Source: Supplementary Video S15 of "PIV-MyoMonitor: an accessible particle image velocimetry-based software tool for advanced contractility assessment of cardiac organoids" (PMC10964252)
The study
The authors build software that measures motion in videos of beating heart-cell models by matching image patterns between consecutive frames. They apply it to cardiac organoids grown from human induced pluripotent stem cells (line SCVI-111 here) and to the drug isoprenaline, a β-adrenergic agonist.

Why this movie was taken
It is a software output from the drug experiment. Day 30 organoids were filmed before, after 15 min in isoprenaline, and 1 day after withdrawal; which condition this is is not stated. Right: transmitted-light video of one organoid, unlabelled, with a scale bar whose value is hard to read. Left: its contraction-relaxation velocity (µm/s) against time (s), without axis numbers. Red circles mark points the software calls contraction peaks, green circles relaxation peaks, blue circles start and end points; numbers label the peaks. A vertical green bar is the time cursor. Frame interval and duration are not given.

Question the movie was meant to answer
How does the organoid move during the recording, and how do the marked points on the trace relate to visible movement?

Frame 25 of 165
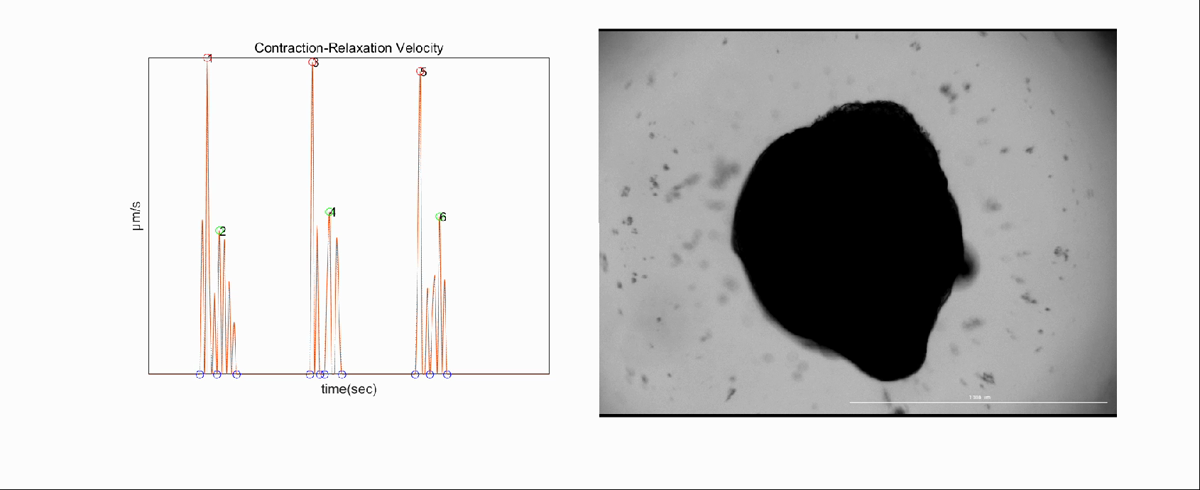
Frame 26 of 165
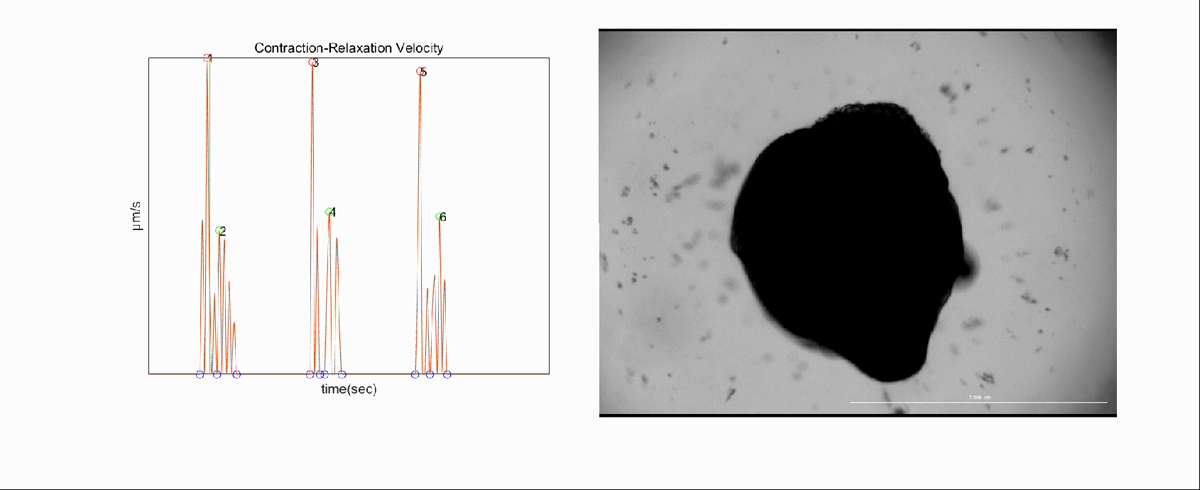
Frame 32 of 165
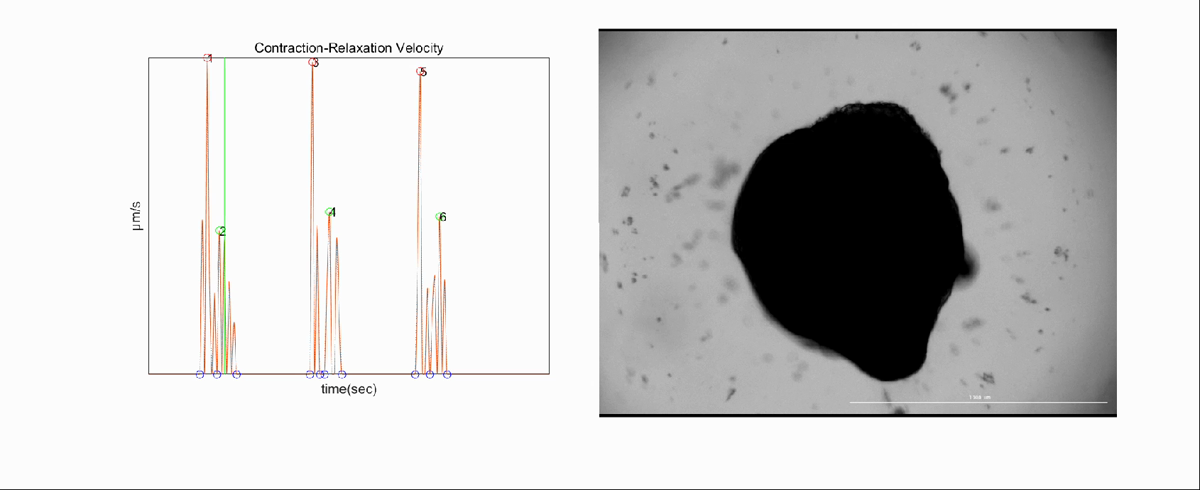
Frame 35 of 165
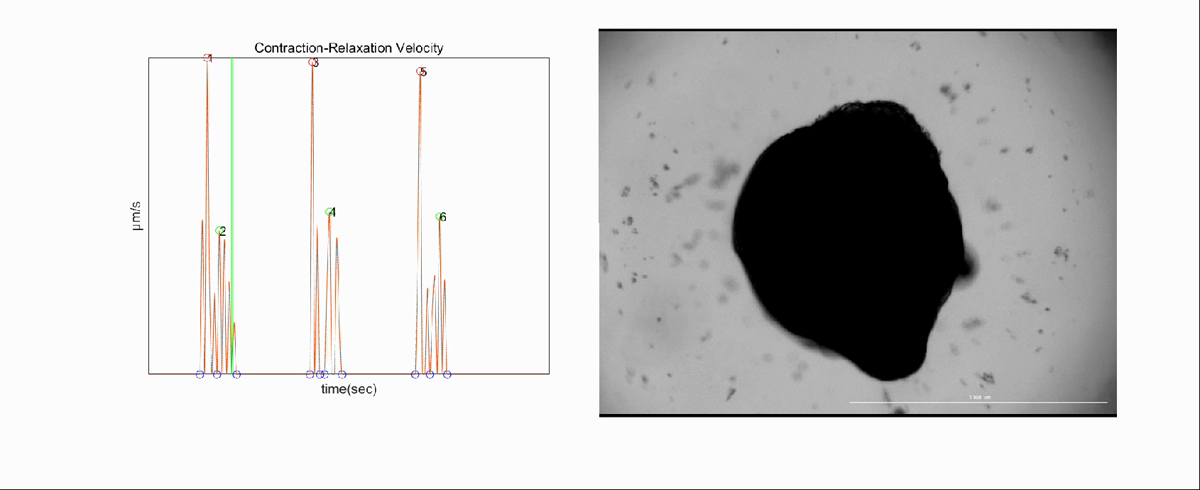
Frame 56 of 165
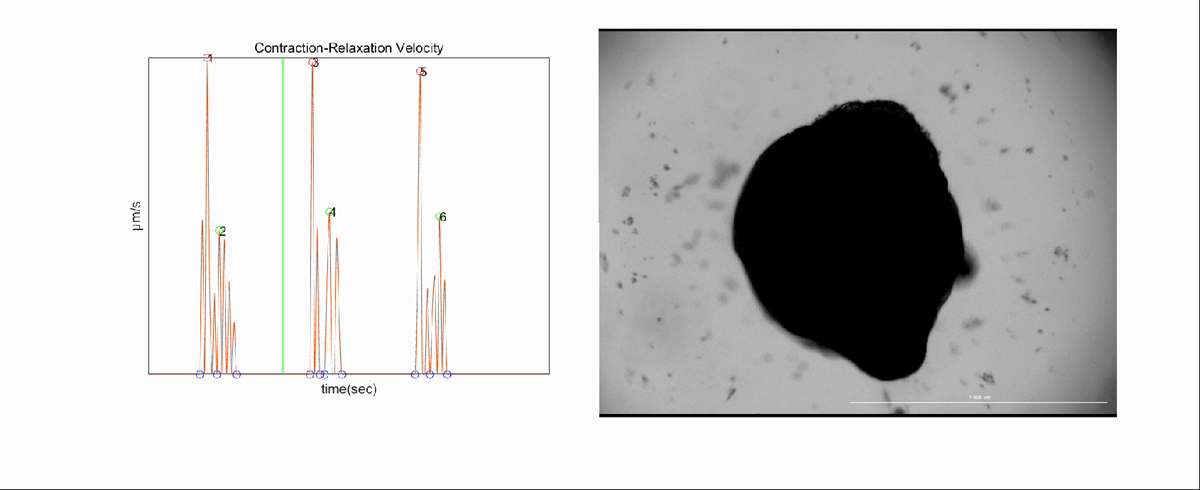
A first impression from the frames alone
Split velocity peaks and changing contraction-to-relaxation delay follow repeated images, not the muscle. Seen in frames: within beats, spikes coincide with tissue steps and most drops to baseline coincide with repeated tissue images; spike number and order differ between beats although the rim's squeeze depth agrees within about 2% and lasts 9-10 frames each time. The trace's contraction-to-relaxation peak delay nevertheless grows from about five to seven to eight frames, and peaks 4 and 6 stand above peak 2. Inference: because the trace itself falls to zero at the repeats, the analysed input probably already contained them, as when a camera runs slower than the file's frame rate. A step spanning two or three file intervals but divided by one would also overestimate peak velocity and invent beat-to-beat variation.

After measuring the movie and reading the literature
Repeated video images break heartbeat trace into spikes
In this film of a beating heart organoid, the jagged speed spikes follow repeated pictures (16 of 16 spikes fall on a new picture, 13 of 13 gaps contain a repeat), while the contraction itself is almost the same every time.

The decisive check cannot be made: the original recording and its timestamps are not supplied, so the speed analysis could not be repeated without duplicates. What follows rests on the published film.

An organoid that contracts and relaxes once should give two smooth humps of speed. This trace shows four to seven narrow spikes per beat. Along the rim, every in-beat interval is either a clear step or at resting level, none of 49 between. Twenty of those 49 are repeats. All 16 spikes fall on steps, all 13 gaps between spikes contain a repeat, and shuffled steps never matched this in 20,000 trials. Rendering alone would not put gaps in a trace already computed, so the repeats were very probably in the analysed video.

The movement itself is nearly alike. Peak displacement agrees within 2.3% in four beats, one of them cut off and untraced. One curve fits them with rms 0.032, and separate relaxation midpoints do not lengthen: 8.8, 8.0, 8.5 frames in the traced beats. Yet the marked delays are 5, 7 and 8 frames.

In simulation, holding this curve for 2.0-2.5 frames scatters the delay over 6-10 frames and inflates peak speed 1.4-fold in contraction and 2.1-fold in relaxation. One result goes against the simple account: the five-frame delay is almost never reproduced. It also needs the software's choice between two near-equal spikes; my rim measure favours the later. Time above half-maximum also varies (7, 10, 8 frames), unlike the reader's 9-10.

Repeats occur in both other organoid films with a raw panel, Video7 (13 of 48) and Video14 (17 of 61). There, 9 of 10 beats keep correctly signed contraction and relaxation marks; in 1 of 10 the 'relaxation' mark falls on continued contraction after a repeat. The single-cell heatmap shows no regular comb but is a weak control, and the engineered-tissue films are inconclusive.

The paper plots this trace as 'Before treatment' in Figure 5C, giving about 15 frames per second, and does not discuss repeats in the text read. Its frame-rate test used regular subsampling. Figure 5M's mean time-to-decay, 0.041-0.047 s, is below one 0.067 s interval; whether repeats shape it is untested. The monolayer comb in Figure 3B is also untested.

MUSCLEMOTION already advises over 70 frames per second. This is a recording artefact, not new biology; why images repeat remains unknown.

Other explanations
1. Real stop-and-go or multi-wave contraction, about 3%. Against: stops at different phases per beat, beats overlay after alignment, same whole-rim pattern in the inspected consecutive contraction steps.
2. Real lengthening of the delay, about 5%. Against: separate midpoints not monotonic. Sub-frame change, or the 0.7-frame earlier midpoint of beat 2, cannot be excluded with 3-4 beats.
3. Repeats made only by output rendering or compression, about 5%. Against: 13 of 13 trace gaps coincide. For: compression can skip blocks, so exact identity of input images is unproven.
4. Threshold and smoothing alone: can set small speeds to zero, but cannot create held images.
5. Low frame rate without repeats: alters peak size, but does not give zeros during monotonic relaxation.

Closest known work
PMC5805275 (MUSCLEMOTION, opened by keyword) is nearest outside the source: it advises more than 70 frames per second to sample the upstroke. Same undersampling hazard; the passage does not treat repeated frames.
PMC10799933 (opened by keyword): cardioid software comparison at 143 fps with consistent frame rate; no repeated-frame analysis in passages read.
PMC10964252 (source, opened): same trace in Fig. 5C, frame-rate test in Fig. 4, repeats not recognised.
PMC13558592 (not opened): frame-duplication detection for forgery.
Left as new: only the demonstration that held images shape this published trace.

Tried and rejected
Whole-panel differences were dominated by compression, so rim pixels were used.
Dark area was rejected as a squeeze measure.
Screen tearing: change spans the whole outline in both paired steps.
The first simulation had an edge error and was replaced.
Engineered-tissue values were too irregular for a control; Video9 is only a weak control (heatmap, every second frame).
Widespread phase mislabelling was rejected: 1 of 10 beats.
Five searches found no paper on held frames in contractility traces.

